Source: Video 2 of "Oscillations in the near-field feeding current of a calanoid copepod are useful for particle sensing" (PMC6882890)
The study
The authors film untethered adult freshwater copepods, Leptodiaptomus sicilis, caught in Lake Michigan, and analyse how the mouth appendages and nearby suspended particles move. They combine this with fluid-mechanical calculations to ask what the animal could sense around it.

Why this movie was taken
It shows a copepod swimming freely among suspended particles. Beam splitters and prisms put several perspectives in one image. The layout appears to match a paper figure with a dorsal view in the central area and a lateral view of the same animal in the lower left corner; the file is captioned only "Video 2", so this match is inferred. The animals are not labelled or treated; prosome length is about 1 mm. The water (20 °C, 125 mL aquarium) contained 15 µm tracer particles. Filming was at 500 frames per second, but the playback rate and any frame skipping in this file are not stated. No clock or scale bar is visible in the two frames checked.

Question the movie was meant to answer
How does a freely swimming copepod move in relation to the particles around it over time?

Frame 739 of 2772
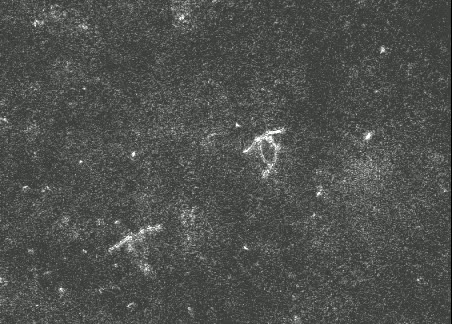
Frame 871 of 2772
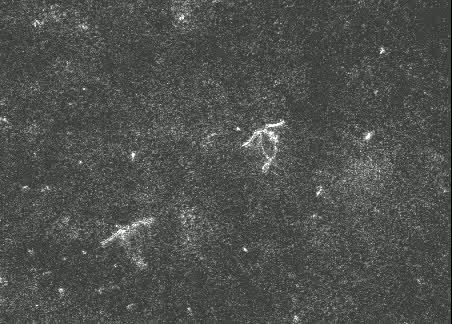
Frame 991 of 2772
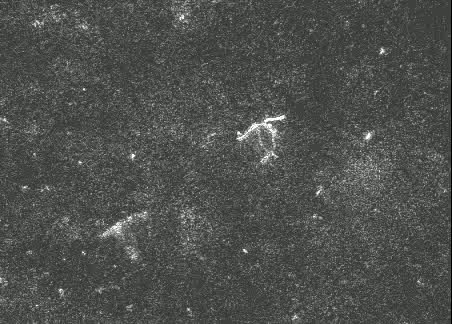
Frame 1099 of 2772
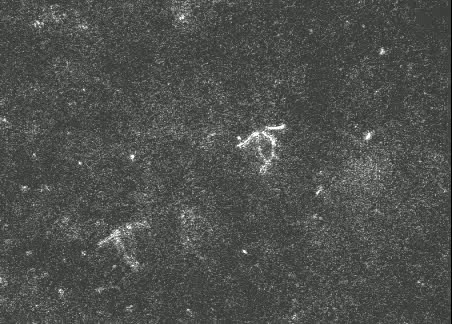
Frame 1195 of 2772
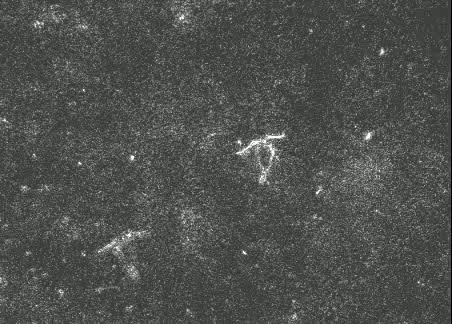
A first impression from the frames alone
Mouthparts stop beating as the particle that is later taken comes level with the antennule. Seen: the particle that vanishes at the head near 2015 can be followed back to frame 1, more than a body length ahead and to one side. It is drawn in during the cruise and comes level with one antennule tip in the central view at about 949-1028. The forebody flicker stops and the climb turns to sinking in that same window, after a flick of that antennule at 886. Cruising on would probably have carried the particle past outside the mouthparts. Inference: the stop could be a response to a particle sensed at the side of the feeding current, which would make the long sink part of handling one item. Against this, the particle is offset in depth from the tip, there is only one event, and later stops had no visible particle nearby.

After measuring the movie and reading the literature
Copepod stops, sinks, then takes a passing particle
In one recorded event, a swimming copepod stops beating its mouthparts as a particle passes beside its feeler, sinks away, then restarts and draws the particle to its mouth, a sequence the source paper already shows and explains in its Figure 2a; whether the particle caused the stop is untested.

A copepod that makes a feeding current must pick single particles out of the water it moves. The first reader saw the mouthparts stop as a particle came beside one antennule, and suggested it had been sensed.

No test here shows that the particle caused the stop, and the one I could run went against it. At this animal's own stop rate a random 100-frame window contains a stop with probability 0.30. The evidence is one event: 1 of 4 main stops, 1 animal, 1 movie. The other two movies cannot test it.

The event itself is real. The animal climbs for about 1000 frames, then turns to sinking within about 30 frames, near 1001-1005. Mouthpart flicker drops while a control region does not, and the beat's spectral peak falls about sevenfold. The particle is followed from over 90 px ahead to the head near 2005, with an interpolated gap at 955-1100. The same particle is visible in the lower view before and after that gap. Both views together put it about 12 px from the antennule and 29 px from the mouth region at the stop, with errors near 2.5 px, or very roughly 0.4 and 0.9 mm. These rest on hand-read points and assume orthogonal, equally scaled views. The apparent touch in the central view is probably a near miss.

During the sink the particle went from 11 to 45 px ahead and moved closer to the midline. On the restart near 1870-1890 it reached the head in about 120 frames.

Other points also count against a response. Stopping itself sets the closest approach. The distance changed little over the preceding 50 frames, so no trigger moment stands out. Two later stops have no visible particle, and the flick at 886 resembles a burst near 281 when the particle was far ahead. The stop near 2048 follows the capture and may be handling. I put a sensed particle at about 55% and coincidental swim-and-sink at about 40%. Detection, the sense used and ingestion are inferred.

The finding is in the source paper. Fig. 2a marks this particle at encounter, sink and consumption, and its caption gives the same explanation; the Results repeat it. The nearest outside paper opened, Jiang 2023 (PMC10336373), reports the same stop, sink and capture in Centropages with diatom chains at about 0.23 mm. Only the rough distance and timing of one event are left as new.

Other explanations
1. Spontaneous swim-and-sink, the particle incidental (about 40%). For: three later stops in about 700 frames, two with no visible particle; the 0.30 chance; many copepods alternate swimming and sinking (PMC10336373). Against: the first cruise is much longer than the later bouts and this sink is the longest; the rate test pools these unlike phases; particles too faint to see could have triggered the later stops.
2. Direct contact with the antennule (under 5%). For: overlap in the central view. Against: the modelled distance is 11.9 +/- 2.5 px; long unseen setae could still touch.
3. Artefact, edit or codec (under 2%). Against: two other particles drift on smoothly and the control region does not change at the stop.
4. Flick at 886 as first sign of detection: undecided; a similar burst at about 281 had no tracked particle close.

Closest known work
PMC6882890 (source, opened): same event and interpretation; only the distances and timings are unreported.
PMC10336373 (Jiang 2023, passages opened), nearest outside paper: Centropages stops before a diatom chain (reaction distance about 0.23 mm), sinks, then swims up and captures it. Same sequence and reading; differs in species and in elongated prey turned by the sinking current. It also describes a Temora whose antennule swept past a chain without contact before repositioning to capture it.
PMC10762428 (reply by Jiang and Strickler, opened): calls swim-and-sink in Centropages a behaviour for detecting, manoeuvring and capturing a diatom chain.
PMC10548087 (comment) and PMC3483301 (nauplii): seen in search only.
Left as new: only a rough 3D distance and timing for one event.

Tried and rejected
Whole-frame difference as a beat measure: dominated by a periodic codec pattern; replaced by a stabilised mouth region with a control. Tracking through 955-1100 locked onto the antennule; gap bridged. An 84 px offset between views failed; about 97 px worked. In the lower view the per-frame peak wanders between 850 and 1350 as the antennules pass, so a constant depth of 115.5 was assumed there. Residual oscillation in the sink is spread over the body and not claimed as beating. Stop-rate chance test: 0.30 for 100 frames, against a causal claim. Drift: two other particles move at 0.017-0.020 and 0.004-0.010 px/frame; this one at 0.041-0.044 in the sink and 0.12 on restart, so plain settling does not explain its motion.

